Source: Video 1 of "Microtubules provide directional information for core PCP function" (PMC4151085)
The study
The authors examine the apical microtubule network of the developing fly wing epithelium, using fixed tubulin staining, electron microscopy, live imaging and a mathematical model, and test how it relates to the Fat/Dachsous/Four-jointed system and the core planar polarity proteins.

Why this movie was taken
Most of the microtubule survey uses fixed tubulin staining, which does not show growing ends. This movie allows a comparison with the live EB1 comet method. It is a live confocal recording of a pupal wing 24 h after puparium formation, with no mutation or treatment mentioned. Green: EB1::GFP, which marks growing microtubule plus ends as comets (stock listed: ciGal4/UAS-EB1::GFP). Red: Cherry::Jupiter, a microtubule-associated protein labelling microtubules (ubi-Jupiter::mCherry). Single panel, 85 frames; the first frame shows green and red, the last only red, which the paper does not explain. Frame interval, scale and wing axes are not stated for this movie.

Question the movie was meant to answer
How do the paths of EB1 comets compare with the orientation of labelled microtubules in the same cells?

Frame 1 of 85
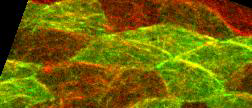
The pupal wing epithelium is a sheet of cells that each carry a web of microtubules just beneath the apical surface, largely non-centrosomal in epithelia of this kind. Jupiter binds along the microtubule lattice and so shows where polymer lies, whereas EB1 concentrates at the tips of growing plus ends and falls off as the tubulin behind them hydrolyses its GTP. In other work on this wing, vesicles carrying core polarity proteins such as Frizzled travel along these tracks, so a slight excess of plus ends toward one side could bias delivery, and Fat/Dachsous/Four-jointed signalling is a candidate for setting that bias. The experiment asks whether growing ends follow the same axes as the labelled polymer.

The tissue is a mosaic for EB1: some cells are rich in EB1::GFP while their neighbours show mainly Jupiter, probably because the Gal4 driver acts unevenly. Only the EB1-rich cells can report growth well. In several, notably one at the upper left, fine streaks run roughly along the cell's length, suggesting an aligned network. Both markers are strong along curved cell borders, consistent with microtubules gathered there, although overlapping neighbours may contribute. Some EB1 probably also coats the lattice, and a single frame cannot reveal growth direction.

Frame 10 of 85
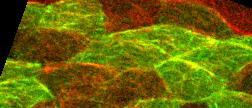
Microtubules inside the cells are growing along shared tracks while the epithelium itself holds still. Cell outlines and the mosaic of EB1 expression barely change, so moving streaks reflect the network rather than tissue flow. In the upper-left cell, a lengthwise EB1 streak clear from frame 7 advances frame by frame, away from the cell's small EB1-rich neighbour and toward its other end, covering a few per cent of the cell's length per frame through frame 10. That is how a comet on a growing plus end behaves. In the central EB1-rich cell with the slanted end, EB1 shifts mostly the opposite way, toward that slanted end, so cells need not share one growth direction.

Other streaks appear, fade and are replaced within a few frames, yet new ones mostly lie along the same long axis. Dynamic instability would produce this, while crowding, cell shape or cortical guidance probably keeps the array aligned; filaments crossing the focal plane could add to the flicker.

The Jupiter- and EB1-rich bands along curved borders persist much better, suggesting bundled or more stable polymer there, or constant replacement along the same path.

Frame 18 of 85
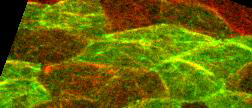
Microtubules along the cell borders are being redistributed while the cells themselves stay in place. Where the EB1-rich cells meet near the centre, the band sloping down into the junction from the left, which separates two EB1-rich cells, breaks up and fades over several frames, while the one rising from the junction to the right becomes more continuous and thicker. EB1 and Jupiter change together there, so polymer has probably shifted or been lost and rebuilt, not just changed its growth rate; a small focus shift across overlapping borders could look similar. Some border bands therefore persist while others remodel within a few frames.

A compact Jupiter spot sits at one end of a Jupiter-rich cell, no brighter or narrower than in the first frames. It may be a bundle seen end-on, a local organising site or a Jupiter aggregate.

Inside cells, growing ends keep running lengthwise. The comet in the upper-left cell continues past mid-cell by about frame 14. In the central cell below the oblique border, one EB1 streak advances toward the slanted end from about frame 16 while another heads toward the central junction, so its plus ends grow both ways.

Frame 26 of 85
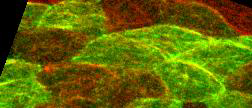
The border-associated microtubules around the central junction reverse much of their earlier change. The band descending into the junction from the left, which had faded, returns from about frame 22 and by frame 26 is a continuous arc over the neighbouring EB1-rich cell, while the band rising to the right becomes thinner. Below the junction, the arched border band extends further around its cell. EB1 and Jupiter change together, so polymer may have rebuilt along the same cortical path. However, several borders sharpen or shift in the same few frames, so a small change in tissue depth or focus is at least as likely. My earlier reading of lost polymer is therefore weaker.

The Jupiter spot persists. In the cell below the junction, a small EB1-rich focus gradually becomes clearer without travelling, possibly a bundle seen end-on or a local growth site.

Elsewhere, growing ends move mostly along the cells' long axes. In the EB1-rich cell above the oblique border, most EB1 streaks now advance toward its tapered end, away from the rising band, and in the central cell one runs toward the slanted end at about frames 21-25. Plus ends thus favour one direction in at least one cell.

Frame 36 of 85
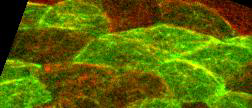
A growing microtubule runs through much of the upper-left cell while the peripheral arrays become easier to distinguish. One lengthwise EB1 comet advances steadily from about frame 28 to 35, away from the small EB1-rich neighbour and toward the opposite end, at close to 3% of the cell's length per frame, in the same direction as the earlier comet there.

The arched band around the EB1-rich cell below the central junction extends over its near shoulder by frames 29-31, then stays, and a gap opens between it and the two bands meeting above. The curved edge of the upper-left cell and the slanted end of the central cell also sharpen by frames 33-36. Because separate cells change together, with both markers involved, a slightly different optical depth probably explains more of this than new growth; coordinated cortical bundling is possible but untested.

The band descending into the junction fades again by frame 36, so its comings and goings are better read as fluctuation than as a sequence of loss and rebuilding. The EB1-rich focus in the lower cell also fades after frame 26, which weakens the idea of a lasting growth site. The Jupiter spot persists, favouring a stable structure.

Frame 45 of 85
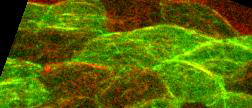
Growing ends can be followed in two cells that meet at the central junction. Inside the central cell, a short oblique EB1 streak is faint at frame 36, clear at 37, shifted along its own axis toward the junction by 39, and gone by 41. That is how a comet behaves when a plus end grows and then stops or leaves the focal plane. Its path tilts away from the mostly lengthwise array, as does another streak in this cell at frame 45, so not every end follows the shared axis. In the EB1-rich cell on the far side of the junction, between the rising and arched bands, EB1 advances away from the junction, and by frames 43-44 a thin line trails back from its leading tip across much of the cell. Such a long tail suggests EB1 along the lattice or several ends following one track.

The slanted end of the central cell and the curved edge of the upper-left cell, which sharpened together earlier, now blur together by frames 41-45, strengthening the focus explanation. Meanwhile the band rising from the junction thickens, and the Jupiter-rich band beside the persistent spot becomes more continuous. Local bundling is possible, but a slightly tilted focal plane could also produce these opposite changes.

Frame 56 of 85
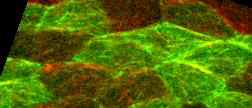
The internal microtubules of the upper-left cell lose some of their lengthwise order, even though the cells keep their places. Lengthwise EB1 streaks dominate there at frame 45, but by frames 55-56 an oblique streak crosses the cell's interior, so the shared axis is a tendency that varies within a cell and over time. The steep line at one end of this cell, strong at frames 51-56, is different: it lies where the cell meets its small EB1-rich neighbour and was visible there before, so it is a border band brightening. The oblique line sloping into the central junction, clearer by frame 56 in both markers, is likewise the border between two EB1-rich cells, returning after it had faded. Focus could contribute to both.

Growing ends run in opposite directions in neighbouring cells. In the cell above the oblique border, an EB1 track moves toward the tapered end from about frame 48. In the cell beyond the junction, tracks run mostly away from the junction. Each cell can thus hold plus ends biased its own way.

Beside the persistent spot, the Jupiter-rich band becomes more diffuse, so its earlier continuity was transient.

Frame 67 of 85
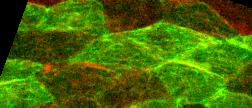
The border microtubules are again rearranging within fixed cell outlines. Around the EB1-rich cell below the central junction, the arched band reaches over the near shoulder from frames 58-60 and extends along the far slope by 65-67, while the band rising from the junction breaks into patches. Polymer may be exchanging between neighbouring cortical paths, but a slightly tilted focal plane could give the same opposite changes.

The oblique border between the two central EB1-rich cells breaks up around frames 58-61, then returns along nearly the same path as a thin line by 63-65. The steep border of the upper-left cell also fragments by about frame 60. The Jupiter-rich band re-forms beside its persistent spot.

Inside the upper-left cell, oblique streaks now cross the array and its lengthwise order is about a third lower than around frame 45, so internal alignment loosens while the outline stays put. In the central cell, growing ends head both ways: one EB1 track moves toward the slanted end from about frame 61, and a short lengthwise streak near frame 65 advances toward the central junction. This array therefore has mixed polarity.

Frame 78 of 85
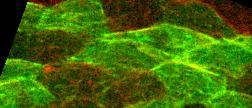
Growing ends continue on cell-specific courses while border microtubules keep redistributing and cell positions barely change. In the EB1-rich cell above the oblique border, EB1 tracks run mainly toward the tapered end, away from the rising band, through much of this interval. In the cell below the junction, short EB1 streaks beneath the arched band advance toward the rounded far edge around frames 74-76.

In that lower cell, the arched band loses its thin extension toward the far corner by about frame 73, while EB1 at the rounded far edge, patchy until about frame 70, forms a curved line from 73. Polymer may be building along another stretch of cortex, though a small tilt in focus could expose one edge and hide the other.

The oblique border between the two central EB1-rich cells breaks up around frames 71-73, then returns by 76-78. It nearly joins a line near the tapered end that sharpens from about frame 73, so together they outline the contact between these cells.

In the upper-left cell, lengthwise streaks regain some order by frame 78, which fits a fluctuating shared axis. The Jupiter-rich band fades while its neighbouring spot persists, so the spot is the more stable structure.

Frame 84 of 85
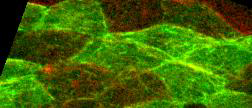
The epithelium's cell borders become the clearest microtubule-associated structures, while the lengthwise arrays inside several cells become less distinct. In the central region, the oblique border closes by frame 84 into a nearly continuous line reaching the central junction, between two EB1-rich cells. Edges of the upper-left cell and of several Jupiter-rich cells sharpen over the same frames. Such a widespread change is better explained by the optical plane moving toward the level of cell contacts than by simultaneous bundling, although polymer may also be gathering at the cortex.

A steep line near one end of the upper-left cell strengthens by frames 83-84. It is the border with the small EB1-rich neighbour, seen repeatedly before, so its return fits the same shift in depth.

The thick band beside the central junction and the Jupiter spot persist. Growth continues as borders sharpen: in the EB1-rich cell above the oblique border, EB1 tracks still advance toward the tapered end until about frame 82. The loose lengthwise axis and that cell's direction of growth therefore outlast the changes along its borders.

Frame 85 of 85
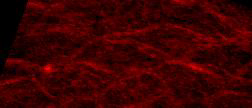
The EB1 signal disappears from every cell in a single frame, while Jupiter-marked microtubules stay in place. Growth cannot plausibly stop across a whole tissue that abruptly with the polymer unchanged, so the EB1 channel is probably just missing here.

Seen alone, Jupiter is similar in formerly EB1-rich and EB1-poor cells, which supports uneven EB1::GFP expression rather than cells with different amounts of microtubules. Its average signal has fallen by about 45% since frame 1, in both kinds of cell, while EB1 stayed steady until this frame; bleaching of Cherry explains this more simply than loss of polymer. The Jupiter spot has kept its contrast against these dimmer surroundings, so it is unusually dense or persistent.

Jupiter remains strong in the thick band descending from the central junction and in much of the oblique border leading into it, so these probably contain substantial polymer. The branch rising from that junction and the steep border of the upper-left cell are only weakly marked, but this frame renders Jupiter coarsely and can hide thin bundles.

Faint internal Jupiter streaks lie mostly lengthwise in the clearest EB1-rich cells, close to the axis of the EB1 tracks. Jupiter alone cannot report which way plus ends point.

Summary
The wing epithelial cells keep a dynamic microtubule web within nearly fixed outlines. Jupiter marks the polymer, and EB1 concentrates at growing plus ends. The frame interval is unstated, so times are frame numbers. From the start, EB1-rich cells lie beside EB1-poor ones. Inside the EB1-rich cells, EB1 comets mostly run along the long axis, advancing a few per cent of a cell length per frame (clear in the upper-left cell at 7-14 and 28-35). An oblique comet at 36-39 is an exception, and the upper-left array loosens at about 55-70 before partly recovering.

Bands along cell borders last longer than internal streaks but fluctuate. Those around the central junction fade, return and thicken; the oblique border between two central EB1-rich cells and the steep border of the upper-left cell come and go throughout. Small focus changes could explain much of this. A Jupiter spot persists throughout. Jupiter dims by about 45%, probably bleaching. At frame 85 EB1 vanishes everywhere while Jupiter remains, most simply a missing channel, not a halt in growth.

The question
EB1 comets and Jupiter-marked polymer share a lengthwise axis. In the four clearest EB1-rich cells their mean orientations agree within about 10 degrees, and Jupiter alone at frame 85 keeps that axis. The match is looser in the cell below the junction, and the file stores colour coarsely, so fine overlap of the two markers is partly forced.

Comets add what Jupiter cannot: direction. Of roughly 90 EB1 tracks detected in six EB1-rich cells, about half go each way along the common axis, but single cells differ. In the cell above the oblique border most head toward its tapered end; in the cell beyond the central junction most head away from the junction; in the central cell they diverge from the middle toward both ends. Lattice EB1 and chance detections make these counts approximate. In other work, plus ends are biased distally in the proximal-central wing but not in the distal-peripheral wing (PMC4810745). Without wing axes or region, and with so few cells, this movie cannot say which case it shows.

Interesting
1. Neighbouring cells grow plus ends in opposite net directions, although their arrays share an axis. Direction and alignment may be set separately. I am fairly confident of the difference in the clearest cells, less of its persistence. Tracking many cells with known wing axes, in wild type and fat or dachsous mutants, would test it.

2. A compact Jupiter spot at one end of an EB1-poor cell is present from frame 1 and keeps its contrast while Jupiter elsewhere dims. It could be a bundle seen end-on, an organising site or an aggregate. I am confident it persists, not what it is. Z-stacks, γ-tubulin or Patronin labelling, and regrowth after depolymerisation would help.

3. EB1 levels differ sharply between neighbours, yet Jupiter is fairly even from start to end. Uneven driver activity is likely, and excess EB1 may leave polymer amount largely unchanged. I am fairly sure of the mosaic but unsure about dynamics, since EB1-poor cells report growth badly. Endogenously tagged EB1, or comparing Jupiter turnover between the two cell classes, would test it.

